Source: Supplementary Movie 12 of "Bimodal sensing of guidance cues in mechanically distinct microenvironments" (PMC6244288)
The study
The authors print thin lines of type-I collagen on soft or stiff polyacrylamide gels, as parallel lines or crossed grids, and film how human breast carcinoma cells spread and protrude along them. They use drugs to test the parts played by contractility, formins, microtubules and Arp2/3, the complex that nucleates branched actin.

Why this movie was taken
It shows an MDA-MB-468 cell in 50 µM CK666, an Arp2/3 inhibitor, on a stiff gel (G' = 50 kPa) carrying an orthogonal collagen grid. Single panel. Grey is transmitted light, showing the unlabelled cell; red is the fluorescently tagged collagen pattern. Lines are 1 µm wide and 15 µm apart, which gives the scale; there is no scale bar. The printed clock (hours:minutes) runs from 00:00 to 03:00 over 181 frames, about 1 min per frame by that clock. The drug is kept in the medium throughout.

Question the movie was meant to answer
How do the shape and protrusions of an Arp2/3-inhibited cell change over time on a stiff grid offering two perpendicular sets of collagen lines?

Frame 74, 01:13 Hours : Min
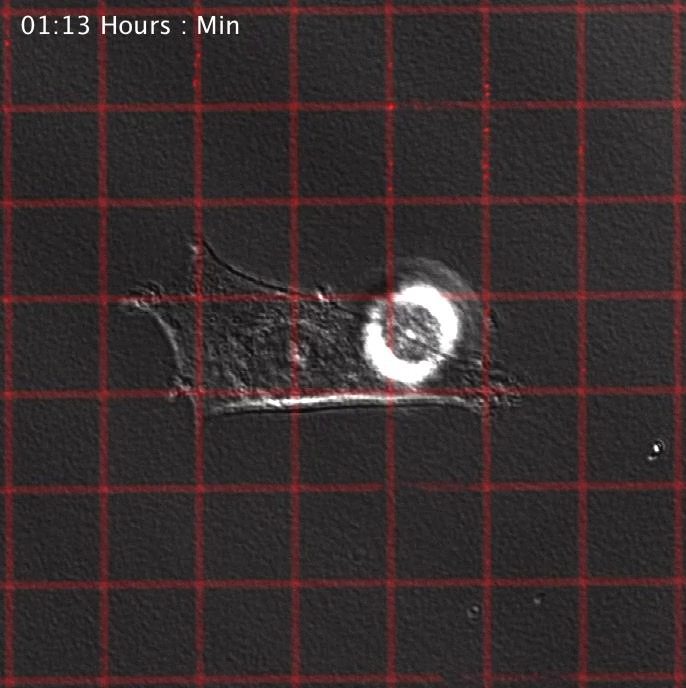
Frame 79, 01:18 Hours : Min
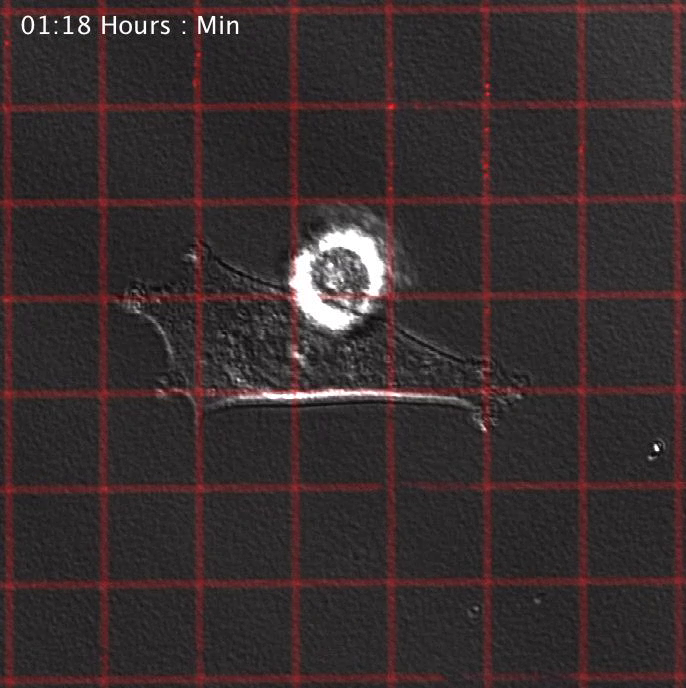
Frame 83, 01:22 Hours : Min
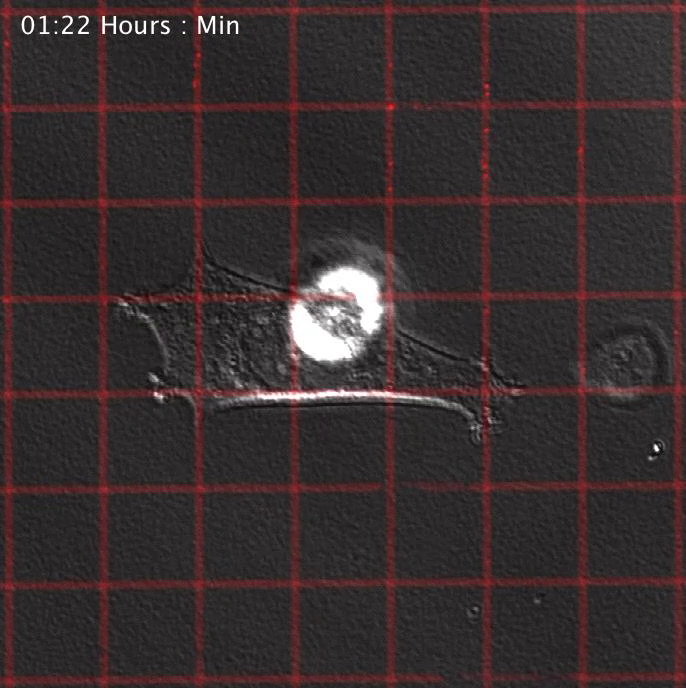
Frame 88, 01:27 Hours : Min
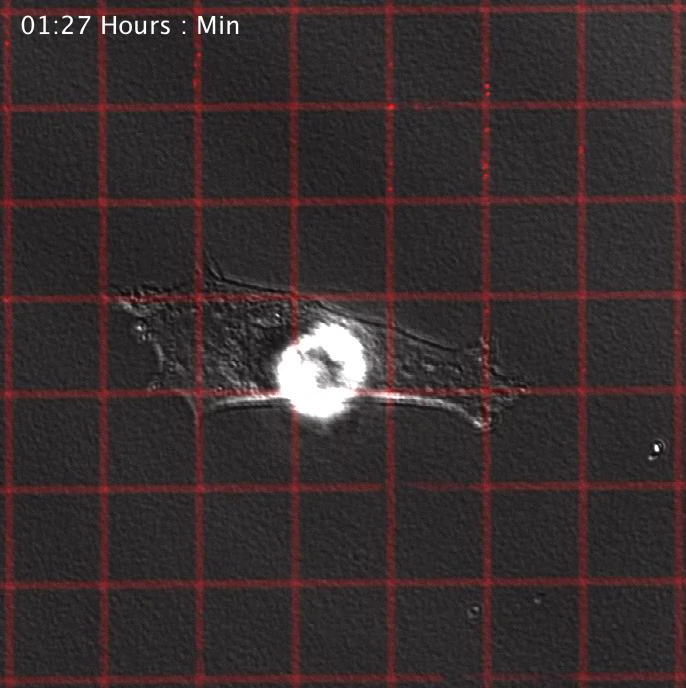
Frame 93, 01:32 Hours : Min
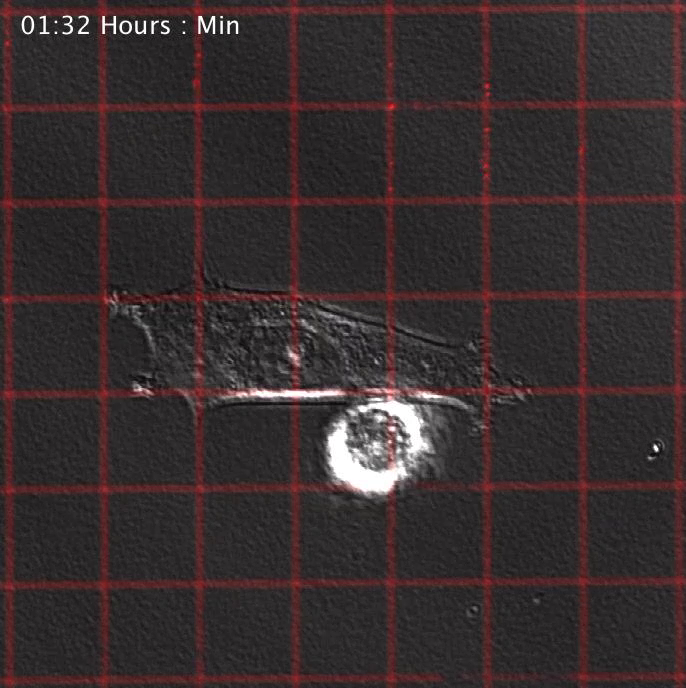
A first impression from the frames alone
Opposite branches at one crossing partly alternate. Seen: the lower branch is lost by about 01:09, regrows by 01:18-01:22, and becomes compact as the upper branch regrows near 01:25. The upper is absent at 02:04-02:13 while the lower persists. The lower shortens as the upper returns by 02:15-02:18. The upper is gone at 02:34-02:42 while the lower is long, and by 02:49 the upper is growing and the lower is lost. Both coexist at 02:24-02:29 and again at 03:00, so the alternation is imperfect. Inference: the branches may compete for actin, membrane or tension at a shared base, which would be a small polarity oscillator running under Arp2/3 inhibition. The notes describe the turnover but not this coupling.

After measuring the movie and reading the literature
Two opposite cell branches seem to alternate
At one end of one cancer cell treated with an actin-branching inhibitor, two opposite side branches on a collagen line come and go, and in two clear cases one grew as the other shrank, but over three hours this does not differ convincingly from two branches acting independently.

The decisive tests cannot be run: there is no second CK666 grid movie, no tension or adhesion signal and no branch cutting. What follows is one crossing in one cell.

A carcinoma cell in CK666 lies along horizontal collagen lines. At its right end it puts short branches up and down the vertical line it crosses. The first reader proposed that these alternate, perhaps as a polarity oscillator.

The events are real. A kymograph of all 181 frames shows the lower branch shortening at frames 66-72, 131-139 and 158-170. The upper branch grows at 83-89, 107-115, 131-149 and 161-181, and collapses at 113-122 and 149-159. Drift is at most half a pixel and floaters were masked.

The alternation is weak. Over frames 69-181 the lengths correlate at -0.44, with about 13 effective samples (p = 0.047); detrended, -0.30 (p = 0.14). Without the last 20 frames it is +0.08. Short-term changes are not significantly anticorrelated. Both branches are long in 46 of 113 frames.

A seesaw must work both ways. In 2 of 2 large upper collapses the lower branch did not change; one small reverse exchange occurs at frames 61-67. The evidence for coupling is one-way: 2 of 3 lower losses overlap clearly with upper growth, giving 10 such frames against 3.9 expected (uncorrected p = 0.043), and the correlation is strongest with the upper branch about six minutes later (untested). But 62-76% of frames lie within six frames of an upper-growth onset, so such coincidences are expected.

Nor is the pairing specific. The lower branch at the left end correlates with the upper right branch at -0.53. I infer a slow shared trend as the lower edge straightens onto a horizontal line, leaving thin fibres below. Tension may help; it was not measured.

In two formin-inhibitor grid movies, 0 of 6 pairs were significantly negative (-0.27 to +0.63), two of them weak tests. That is a different drug and gel.

The paper reports horizontal commitment in this movie. Supplementary Fig. 7 shows apparently this cell along another line, with low oscillation. I found no treatment of coupling. Seesaw competition between arms is already described on networks in other cells (PMC12757058).

Conclusion: branch turnover is seen in this cell. Coupling is not established, and an oscillator is not supported. One-way hand-over remains possible, but needs many cells or laser cutting of one branch.

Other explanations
1. One-way mechanical coupling of any kind: the lower adhesion lets go, the bright lower arc straightens, and freed tension or material favours the upper branch. Probability about 0.2. For: lower loss and upper growth coincide at f131-139 and f158-170, with a smaller case at f66-73; thin fibres remain below at f138-140 and f164-176; 10 v 3.9 frames; upper lag of about 6 min. Against: 2 clear cases. 62-76% of frames lie within 6 frames of an upper-growth onset, so 2 of 3 or 3 of 3 coincidences is expected by chance. Untested: tension, adhesion release as trigger.
2. Reciprocal competition or polarity oscillator, as proposed. Probability about 0.06. For: anticorrelation over f69-181 (p = 0.047); the small f61-67 event in the reverse direction. Against: of the upper losses, lower growth starts within 6 frames in 1 of 4 at the loosest threshold and 0 of 2 at stricter ones; r near 0 or positive before f160; both branches often long together; no fixed period seen.
3. Artefact (drift, focus, floaters). Probability about 0.04. Drift is small and floaters brief and masked. Residual bias: upper length partly measures where the free edge crosses the line.

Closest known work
Nearest opened: PMC12757058 (passages read): branched HUVECs and macrophages on hexagonal networks; model and data show competing arms with seesaw oscillations during directional choice, measured by actin at the tips. Same idea as the proposal. It differs in cell type and geometry; my search for Arp2/3 and CK666 in it returned no passage on either. What would be left as new is only the Arp2/3-inhibited case at a right-angle crossing, and the coupling is not established here.
PMC6244288 (source; opened): protrusion-retraction oscillations across grids, lowest in CK666 (Supplementary Fig. 7). Apparently the same cell on a different line; no coupling of opposite branches.
Ron et al., Nat. Phys. 2024 (single Y-junction seesaw): known from the citation in PMC12757058; not found in a check, not opened.
PMC10150694 (title and abstract opening only): competing fronts of neutrophil-like cells in bifurcating channels.
PMC4900667 (title and abstract opening only): membrane tension limiting secondary fronts in neutrophils.
PMC13279283 (title and abstract opening only): long-range mechanochemical front-back coupling.

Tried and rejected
First two tip trackers (inside-out with gap tolerance; first pass on smifH2 arms) broke at smooth patches inside the cell; their correlations were discarded and replaced by outside-in tips, checked by overlay. Plain circular shifts gave p = 0.00-0.04 for lengths over f69-181, judged too optimistic with a trend; replaced by IAAFT surrogates. Lag correlation had broad peaks of both signs, from about -0.69 (changes, upper leading by 25 min) to +0.46, as a few slow events can give; it was not tested against surrogates. In a check one arm saturates at the window edge for Movie 10 (199,292) and Movie 11 (297,198), so those two pairs are weak. No multiple-test correction was made. DMSO and blebbistatin grid pairs were not tracked. An earlier claim that reverse events were absent was narrowed: a check has a small one at f61-67.

